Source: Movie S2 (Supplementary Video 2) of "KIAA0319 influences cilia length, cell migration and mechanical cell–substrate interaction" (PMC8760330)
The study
The authors use CRISPR-Cas9n to knock out KIAA0319, which encodes a transmembrane protein, in human RPE1 retinal pigment epithelial cells, and examine cilia, cell migration and the forces cells apply to their substrate.

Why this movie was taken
It records single knockout cells (line Ex6KO) at low density on a soft elastomer micro-cavity (effective stiffness about 6 kPa); a companion movie shows wild-type cells. Left: phase contrast. Right: the substrate displacement map of the same field, measured by Elastic Resonator Interference Stress Microscopy (ERISM). No fluorescent marker is used. The colour bar runs from -500 (black/blue) to 500 (white/yellow), probably in nm (unit not printed); orange is near zero, negative values are taken as downward indentation and positive as upward pulling. 20x objective, one frame every 5 min for about 17 h; clock in hh:mm. Scale bar 100 µm.

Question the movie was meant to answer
How do cells lacking KIAA0319 move and change shape over time, and where and how strongly do they deform the substrate?

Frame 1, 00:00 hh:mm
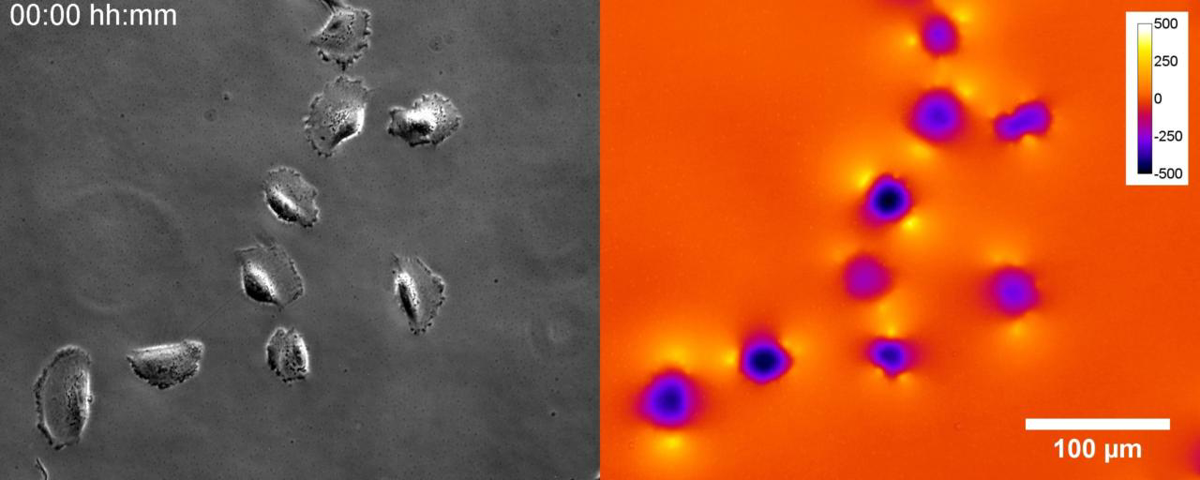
These KIAA0319-knockout RPE1 cells are already adhered, spread and mostly polarised, and each is pulling on the soft substrate on its own. In crawling cells generally, actin polymerisation pushes out a thin lamellipodium, integrin adhesions anchor it, and myosin II contracts the actin network between adhesions, pulling them inward and drawing the rear forward. On gold-coated ERISM cavities, this inward pull raises the surface at the peripheral adhesions and probably bends it down beneath the body, like a compressed sheet of paper (PMC12643016), so a central dent need not mean that the nucleus is pushing.

That pattern is present here: each cell sits over a central indentation, and several have small lifted spots at or just beyond their edges. Most cells have a broad, thin lamella with a ruffled margin on one side and a thick, phase-bright body, probably containing the nucleus, set toward the other. In the elongated cell at lower left, the lifted spots lie at the two ends of the long axis, so its contraction probably runs across the presumed front-rear axis, between the flanks.

Indentation differs severalfold between cells, from about -200 to near -500 on the scale, so contractility or adhesion varies even within this line. Whether the lamellae predict migration direction, and whether losing KIAA0319 alters force, needs later frames and the wild-type movie.

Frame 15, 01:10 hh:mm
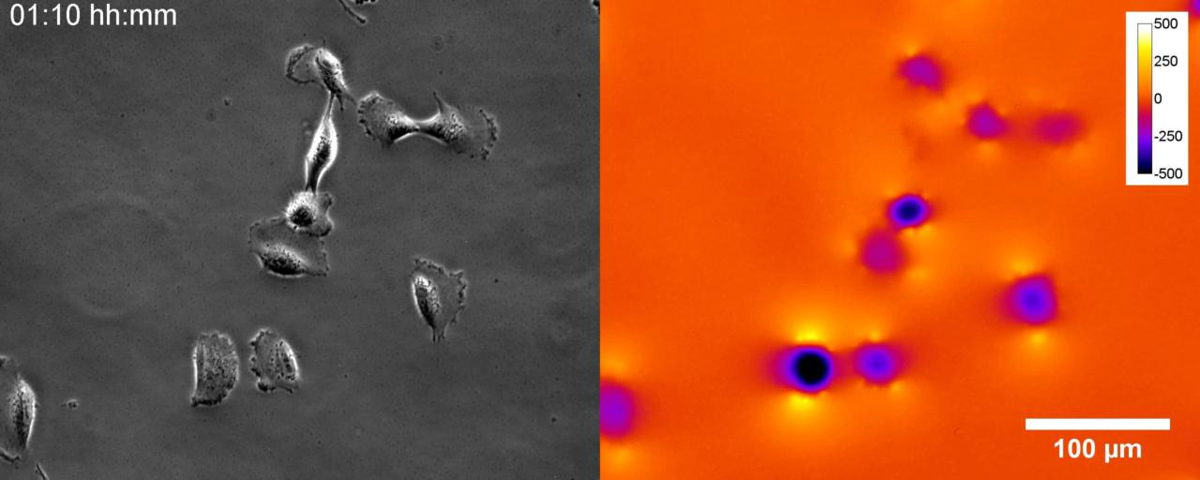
Over this interval the cells crawl, turn and meet, and their traction pattern reorganises with them. The lower-left cell and the isolated right-hand cell both advance on their lamella side, the former by about 30 µm, supporting lamella-led migration. The lower-left cell's neighbour instead turns: its indentation deepens beyond the scale's limit by 00:10, it swings its lamella around, retracts a trailing tail by 00:45, then spreads as a crescent travelling toward the next cell. Its lifted spots rotate to its new flanks while the dent stays at the limit, so contractile bundles probably re-form across the direction of travel without the cell losing its pull.

In the upper chain, a spread cell touches the cell above at 00:30, loses its lamella and becomes a thin spindle linking its neighbours, while its indentation fades from about -300 to near zero. It has probably lost substrate adhesion and contractile loading, either because of the contact or because it is starting to round for mitosis; some tension may pass through its neighbours. The upper-right cell extends into a dumbbell with two weak indentations: either opposing lamellae pulling on one cell, or daughters separating late in cytokinesis.

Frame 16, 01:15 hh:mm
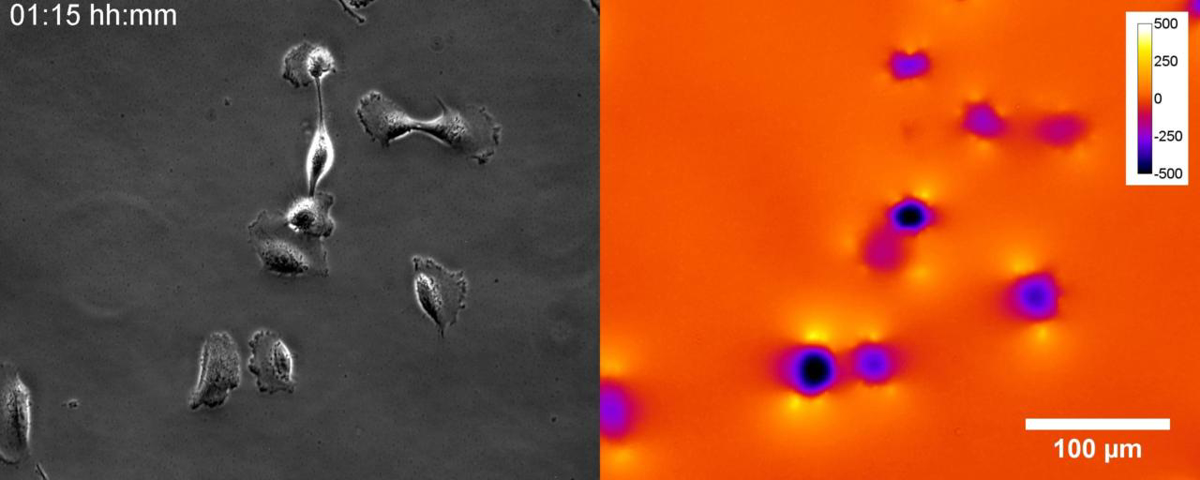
The top cell of the chain lets go at its rear. Within five minutes it loses the tail that reached toward the dumbbell-shaped cell, and its body rounds up behind its lamella, leaving only a thin strand to the spindle cell. The lifted substrate beside that tail had already fallen away over the previous ten minutes and barely changes now, so the tail was unloaded before it came free. The cell's own indentation deepens from about -200 to -280, becomes more compact and shifts some 8 µm forward. Rear adhesions have probably failed under myosin tension, letting the cortex recoil and concentrating contraction under the body.

The spindle still barely deforms the gel, consistent with weak adhesion. Below it, the compact cell's indentation deepens from about -425 to the scale limit; lift fades on its lower side and appears at its upper edge, near the spindle's foot. Its traction has therefore shifted toward that side, through new adhesions there or pull from the spindle; these frames cannot separate them. The more spread cell beneath weakens slightly.

The dumbbell keeps its narrow bridge and two weak indentations, so its identity stays open.

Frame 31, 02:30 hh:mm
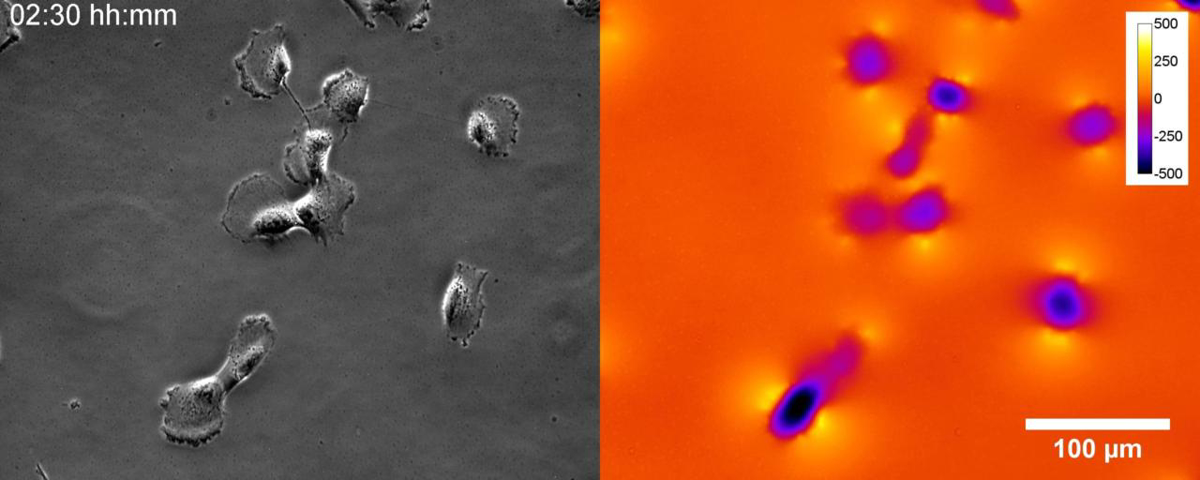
The spindle cell was entering mitosis: it rounds into a phase-bright ball by 01:25, is cleaved into two lobes by 01:40, and two daughters flatten from about 02:05. This favours mitotic adhesion disassembly over contact as the reason its indentation vanished; in other cells, focal adhesions are taken apart at mitotic entry as kindlin is degraded (PMC9106588). Shallow paired indentations return from 01:55 as the daughters respread, probably rebuilding adhesions and stress fibres.

The top cell's recoil goes on loading the gel: its dent reaches about -450 by 01:35, then eases to -260 as it spreads. The dumbbell's bridge thins, lengthens and is at most a faint thread by 02:00, leaving two cells with opposing lamellae, most likely daughters crawling apart to finish abscission. The one nearer the chain indents steadily more as the bridge stretches, from about -225 to -330, and reaches -440 after it parts.

The lower pair touch, align and merge their indentations. The left cell, formerly heading toward its neighbour, now has its broad lamella on the far side, while the other elongates away: probably contact inhibition of locomotion, with a neck still joining them.

The compact cell's upper lift outlasted the spindle's rounding, favouring its own adhesions; its indentation weakens after 01:45 as it spreads.

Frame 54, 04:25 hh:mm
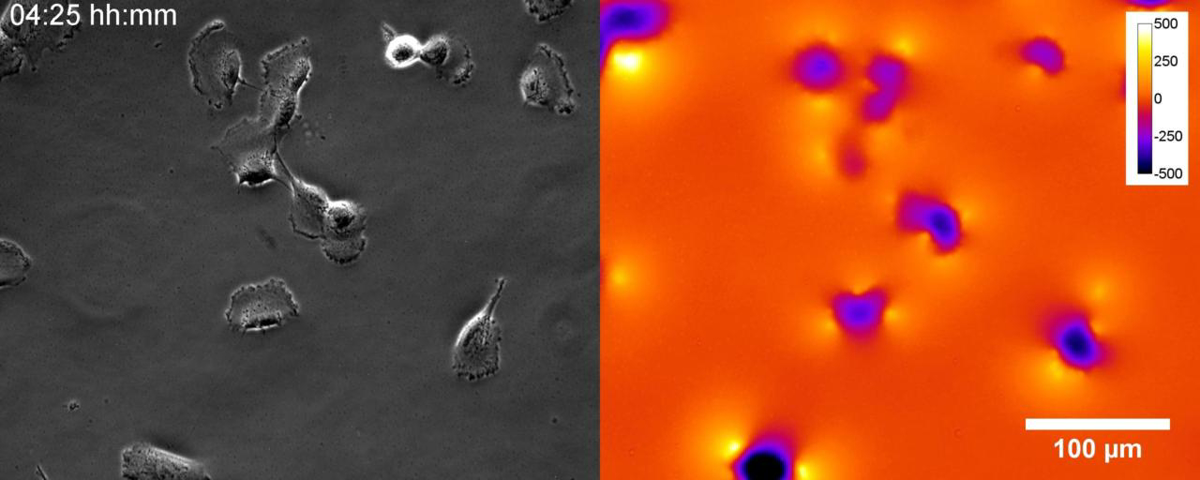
The cells now mostly disperse, and traction follows each cell's adhesion state. The lower pair's neck thins to a thread by 03:10 and breaks by about 03:20-03:30. One partner crawls off with its indentation still beyond the scale. The other recoils into a crescent with its lamella pointing away; its indentation deepens from about -150 at 03:00 to -340 at 03:30, then settles near -300 with lifts at both flanks. So rapid a gain around the release resembles the top cell's recoil, and suggests tension gathering under a shorter body, although stronger adhesion could contribute.

The mitotic daughters part in opposite directions: one stays against the cell above, the other crawls down beside the lower right chain cell, pairing their indentations and leaving a thin strand behind. The broad left chain cell stays spread but pulls weakly, mostly between -100 and -200.

At the top, a newly arrived cell indents the gel to about -380 at 04:10, then rounds into a phase-bright ball by 04:25 as its indentation vanishes, while its attached neighbour keeps pulling. This is probably mitotic entry, supporting adhesion disassembly as the cause of traction loss.

The isolated right-hand cell repolarises downward, stretching a tail behind it, with lift toward both tail and front.

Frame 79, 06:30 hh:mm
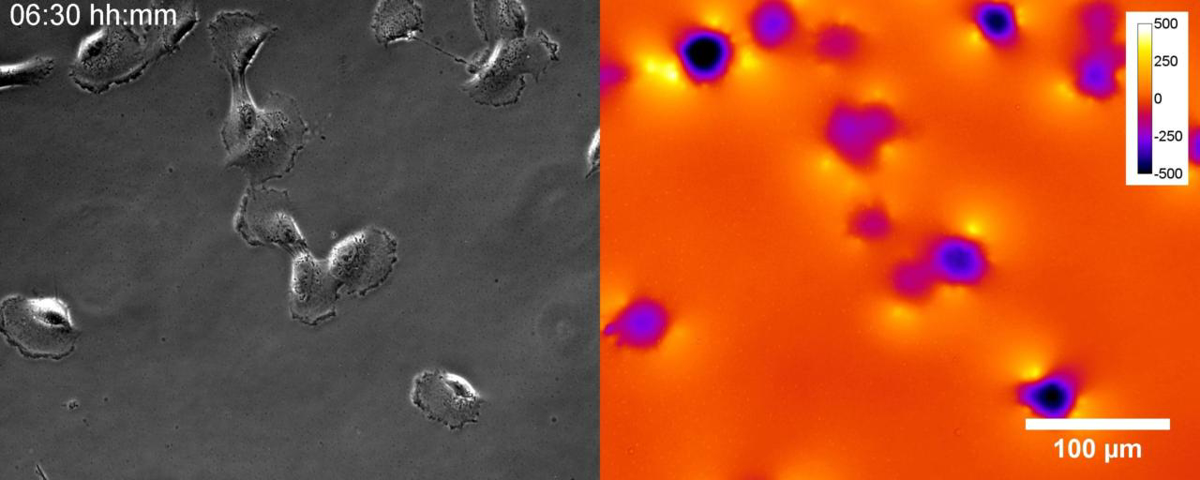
Rounding and respreading again switch traction off and on as two more cells divide. At the top, the ball is still round at 04:45, is cleaved into two lobes by 04:55 and flattens from about 05:10, confirming the mitosis suspected earlier. Indentations return, and the outer daughter later pulls hard (about -460) while still tethered by a thin strand to a mass that probably holds its sister and the old neighbour.

In the chain, the broad, weakly pulling left cell draws in its lamella from 05:00, rounds into a ball with almost no indentation by 05:20, trailing a thread to the cells below, and cleaves by 05:35. The daughters respread from 05:50 beside the earlier mitotic daughter, sharing a dent of about -240 with it by 06:15. Even a cell that pulled only about -160 beforehand thus goes through the same loss and return.

The crescent cell crawls up against the lower pair. While the three touch, their indentations become shallower, and one, probably the daughter born at 01:40, then crawls away toward the chain, pulling only weakly.

The isolated right-hand cell retracts its tail by 04:50 and its indentation deepens from about -390 to -470 within five minutes, as after the earlier rear releases.

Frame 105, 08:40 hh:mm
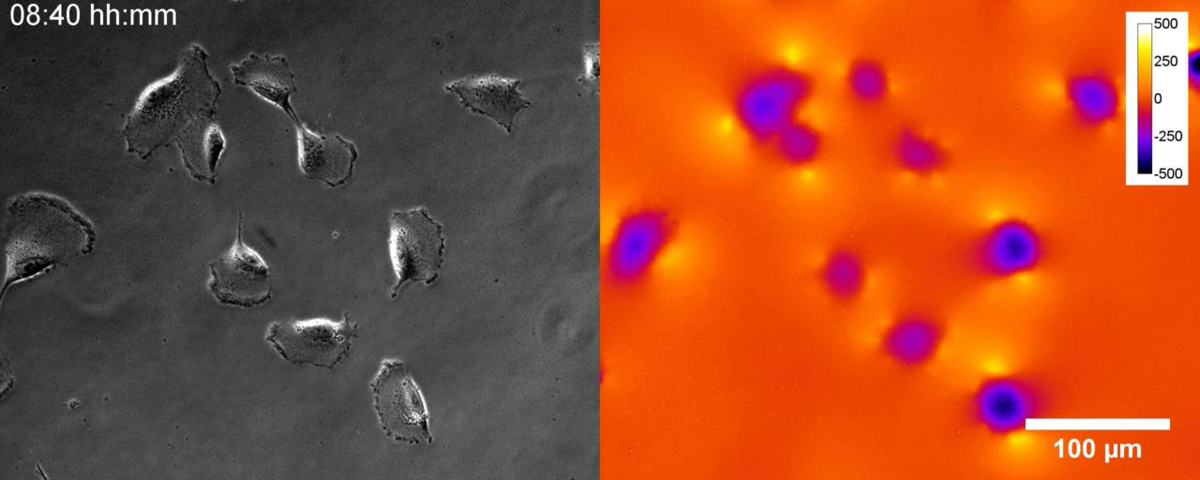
The crowded chain breaks up into mostly separate cells, and traction partitions among them as contacts are lost. The chain's uppermost cell pulls free at 06:50, and the weak-pulling cell moves up into the central cluster, trailing and then losing its strand to the lower pair. By 07:35 the cluster is a rosette with four lamellae pointing outward and bodies still joined at the centre, probably including both daughters of the 05:35 division, a geometry that fits contact inhibition of locomotion.

The lower member, the weak cell just arrived, loses its indentation gradually, from about -115 at 06:50 to almost nothing at 07:35, while it stays spread, so mitotic rounding cannot explain this dip. Its contraction may instead be balanced through its neighbours, or its adhesions may be weak. By 07:55 it has recoiled onto a thin tail and indents to about -150 again, while the left member separates and deepens to about -300.

The lower pair also part by 07:55, and the right-hand partner's pull rises to near -490, then subsides to -370. The upper-right cell snaps from its neighbour at the same time, deepening from -240 to -360 within five minutes. Conversely, the strong upper-left cell spreads and meets the freed left member, easing from beyond -500 to about -300; spreading and contact may both redistribute its load.

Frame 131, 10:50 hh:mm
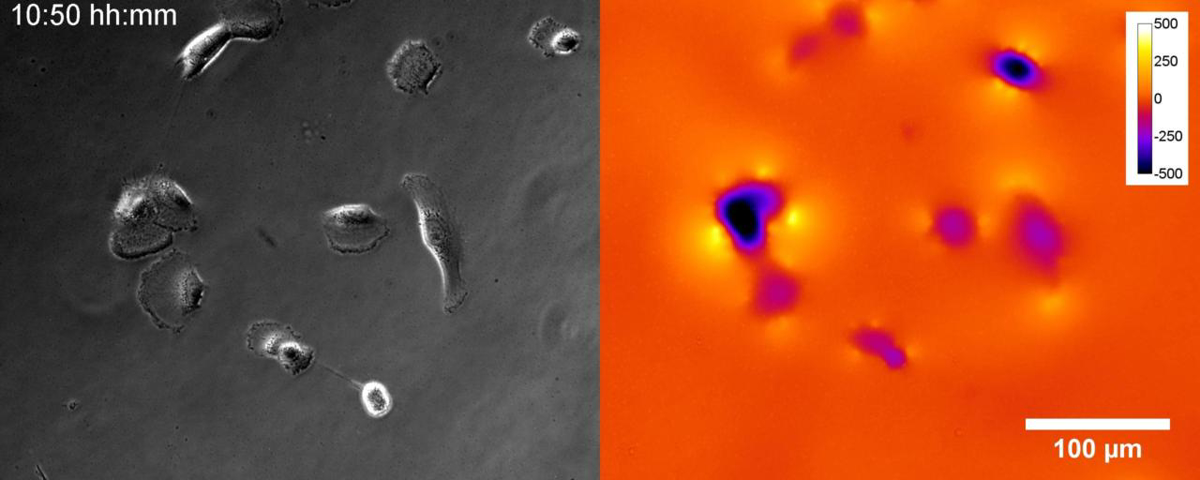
Division again switches traction off, while interphase cells redistribute it as they elongate or recoil. In the lower group, the middle cell rounds on thin strands by 10:00, its indentation gone, and cleaves by 10:20; its daughters respread with a shared indentation near -200 by 10:50. The strongly pulling cell beside it also rounds, dropping from about -390 to near zero between 10:10 and 10:30. Probably it too is entering mitosis, but no clear cleavage is visible yet.

At upper left, the strong cell stretches to about 130 µm with one end against the left-edge cell, easing to about -210. That end lets go at 10:15, and its dent deepens to about -310 within five minutes, only to fade below -100 by 10:50 as its lamella shrinks. The isolated upper-right cell likewise retracts its tail by 10:20, deepening from about -270 to the scale limit by 10:40. Conversely, the right-hand chain cell stretches between two opposing ends as its indentation broadens and eases to about -200. Depth therefore probably tracks how concentrated the load is, as well as total contractility.

The left-edge cell recoils from its tail, then, freed of the stretched cell, nestles against another; their indentations merge beyond -500 with strong flank lifts. Contact does not always lessen traction, although overlapping displacements may contribute.

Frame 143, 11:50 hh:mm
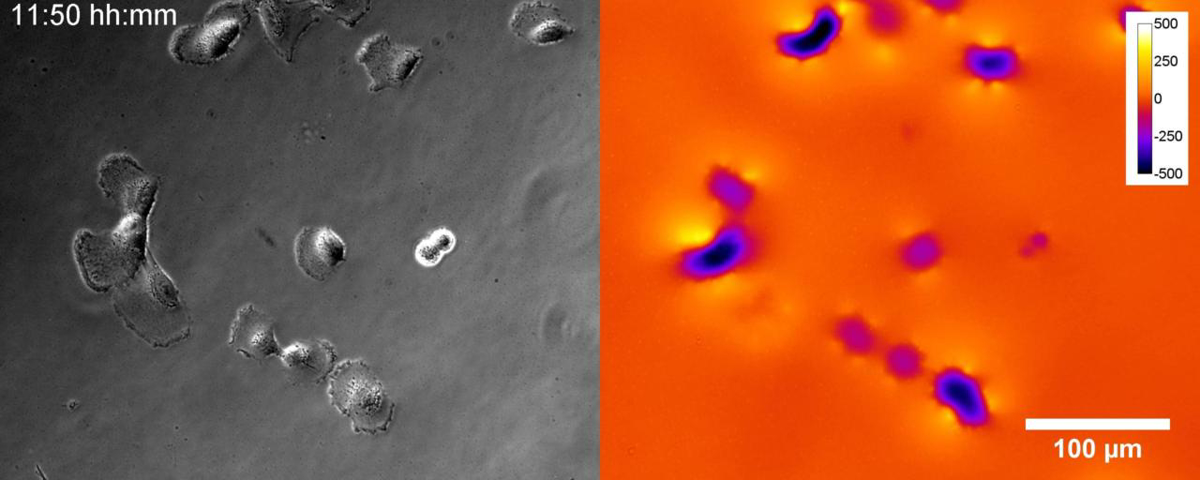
Three cells complete apparent divisions, and their daughters rebuild traction at different rates. The rounded lower cell cleaves by 10:55, confirming the suspected mitosis. Its respreading, still overlapping daughters share an indentation of about -260 by 11:10 and -470 by 11:40, easing slightly by 11:50, whereas the neighbouring sister pair separates into two dents of only about -160 to -180. Strong pulling may therefore recover with the parent's adhesion and actomyosin state, although overlapping displacements could exaggerate it.

The elongated right-hand cell retracts into a ball by 11:20 and splits by 11:40, so its earlier easing may partly have been pre-mitotic adhesion loss rather than only load spreading. The upper-left cell rounds into a ball by 11:05, becomes two-lobed by 11:20, then flattens and indents to about -500 by 11:50.

In the left cluster, lamellae pull outward and the merged indentation divides. The lower member, the same cell that fell silent in the rosette at 07:35, stays spread while its dent fades from -150 to almost nothing. It has again lost traction while joined to neighbours and without rounding, so its contraction is probably balanced through them or weakly anchored; lift from the strong neighbour's flank may also offset its dent.

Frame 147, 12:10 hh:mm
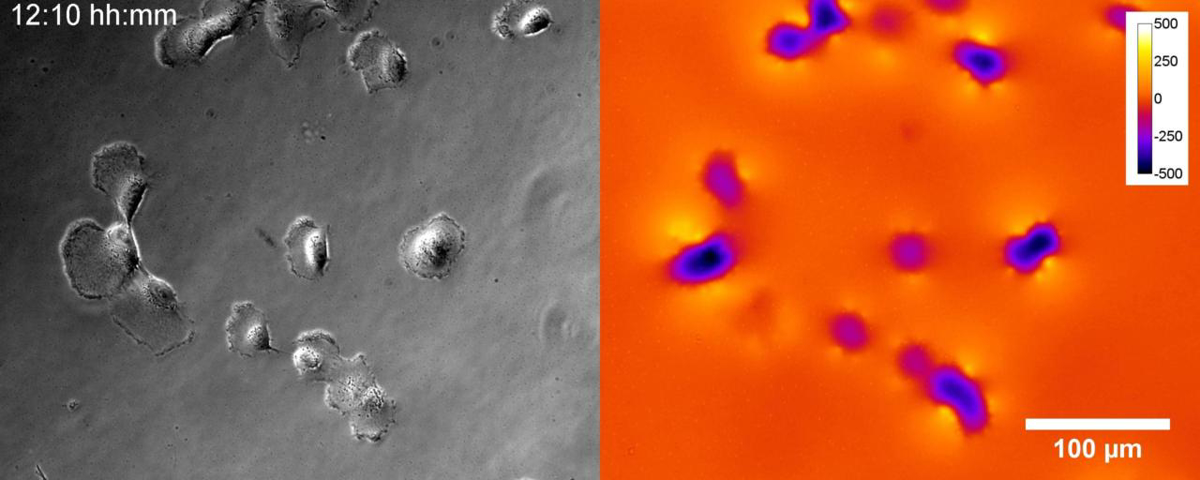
The newly divided right-hand cell re-engages the gel within 20 minutes. Its two lobes put out ruffled margins by 11:55 and flatten into one broad, still-joined mass by 12:00; their paired dents deepen from about -135 to -440 and merge, with lifts appearing at the flanks. Mitotic exit has probably let integrin adhesions and actomyosin bundles reassemble together. This exceeds the roughly -200 seen before rounding, so recovery does not simply restore the parent's latest pull, although the adjoining daughters' displacements add together.

The upper-left pair's shared dent resolves into two as the cells draw apart, supporting the division suspected at 11:20. Below, the overlapping sisters spread along their shared axis and ease to about -370, while the weaker pair draw apart to a thin strand; one sister turns its lamella and meets the stronger pair.

The central cell advances on its lamella with its body compressed into a narrow bar, yet its pull stays near -200, so steady crawling needs no surge in traction. The left cluster changes little; its lower member remains spread but barely indents.

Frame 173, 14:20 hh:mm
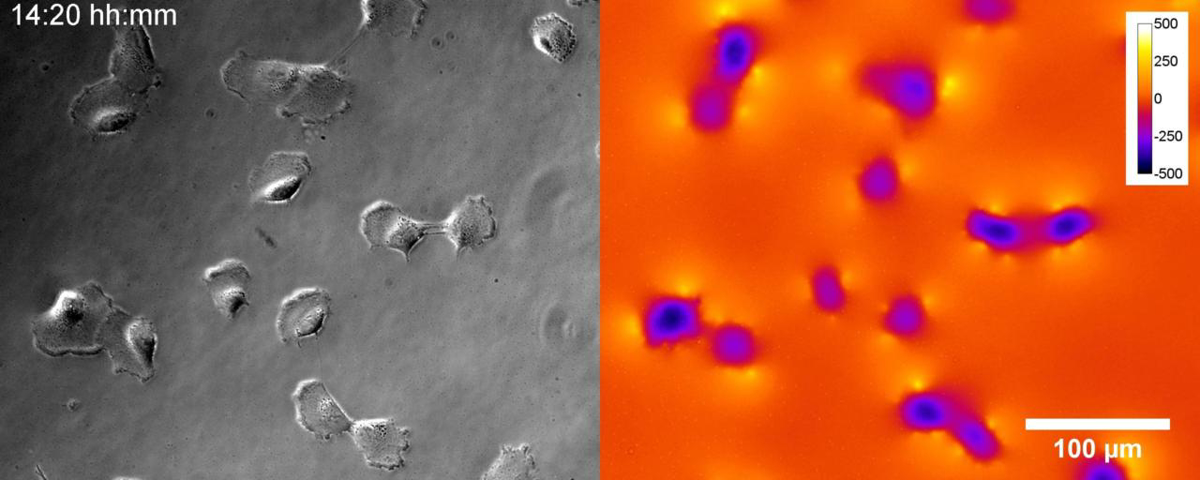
The cells now mostly part, and dividing contractile load between daughters accompanies the late separation of the right-hand pair. Their joined mass becomes an arch by 13:15, then two outward-facing lamellae linked by a narrow bridge at 14:20. One merged dent reaches the scale limit at 12:20, lengthens, eases, and resolves into two near -380; opposing traction is probably stretching the bridge toward abscission.

In the left cluster, the spread lower member regains traction gradually as its neck thins and breaks: about -50 at 12:20, -110 at 12:55 and -150 at 13:15, then a plateau. It draws in its spread margin at 14:00 and deepens to -280 by 14:10. It still reads about -250 at 14:20 with its neighbour's lamella against it, so contact does not silence it at once; how it is coupled to its neighbour, or how well it is anchored, may matter more than touch itself.

The central cell crawls roughly 50 µm while its dent deepens to about -350 at 12:55, then eases to -200. Its traction is therefore less steady than I suggested, though movement continues through both states. Below, the weaker sister draws out and releases its tail from the stronger pair by 14:00; its dent roughly doubles, from about -110 at 13:15 to -210 at 13:55, but stays shallow compared with earlier recoils.

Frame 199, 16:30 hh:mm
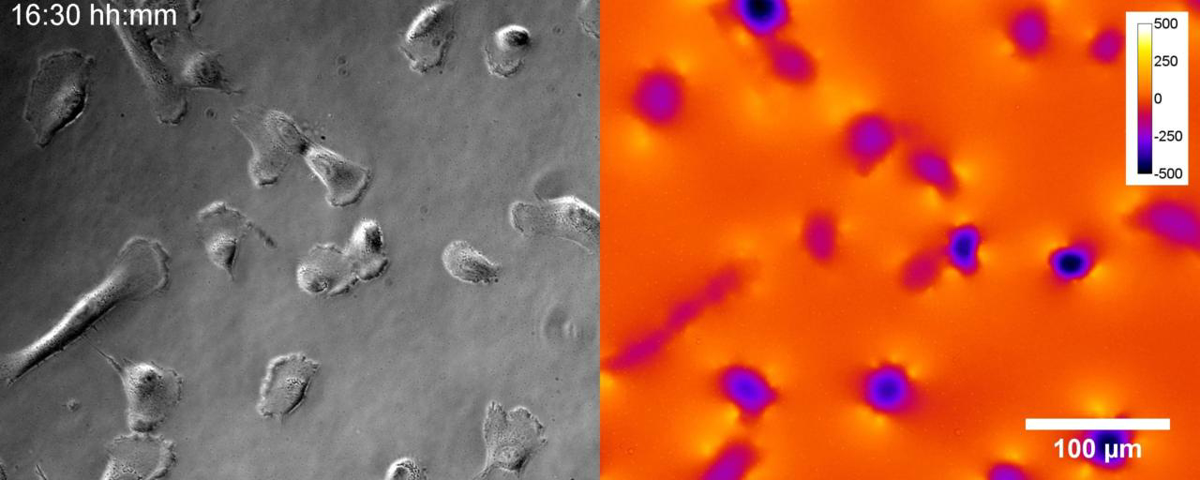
The late bridge between the right-hand pair gives way by 14:35. Both sisters recoil into compact cells and their dents deepen from about -380 to -450 and beyond -500, so they had probably been loading the bridge as well as the gel. They then diverge: the right sister stays at or near the scale limit, still about -470 at 16:30, while the left eases to -260 by 16:15 as it crawls into another cell, then deepens to -390 as its body compacts against it.

In the left cluster, one cell stretches into a spindle at least 140 µm long, its dent easing from about -400 to -130. This supports load spreading, though weaker contractility is also possible. Its neighbour, the cell that fell silent twice before, does so again: tucked against the stretching cell it fades from -250 to almost nothing by 14:50 while still spread, then recovers as it crawls off on thinning strands, to -200 by 15:45 and about -350 once they break near 16:05. In colliding neural crest cells, contact takes apart nearby cell-matrix adhesions (PMC5988567); something similar is possible here, as is balancing of its pull through the neighbour.

The central cell meets the upper group by 14:50 and deepens to about -400 by 15:30. Probably the same cell then draws away on a neck with its lamella facing outward and its dent back near -200, fitting contact inhibition of locomotion.

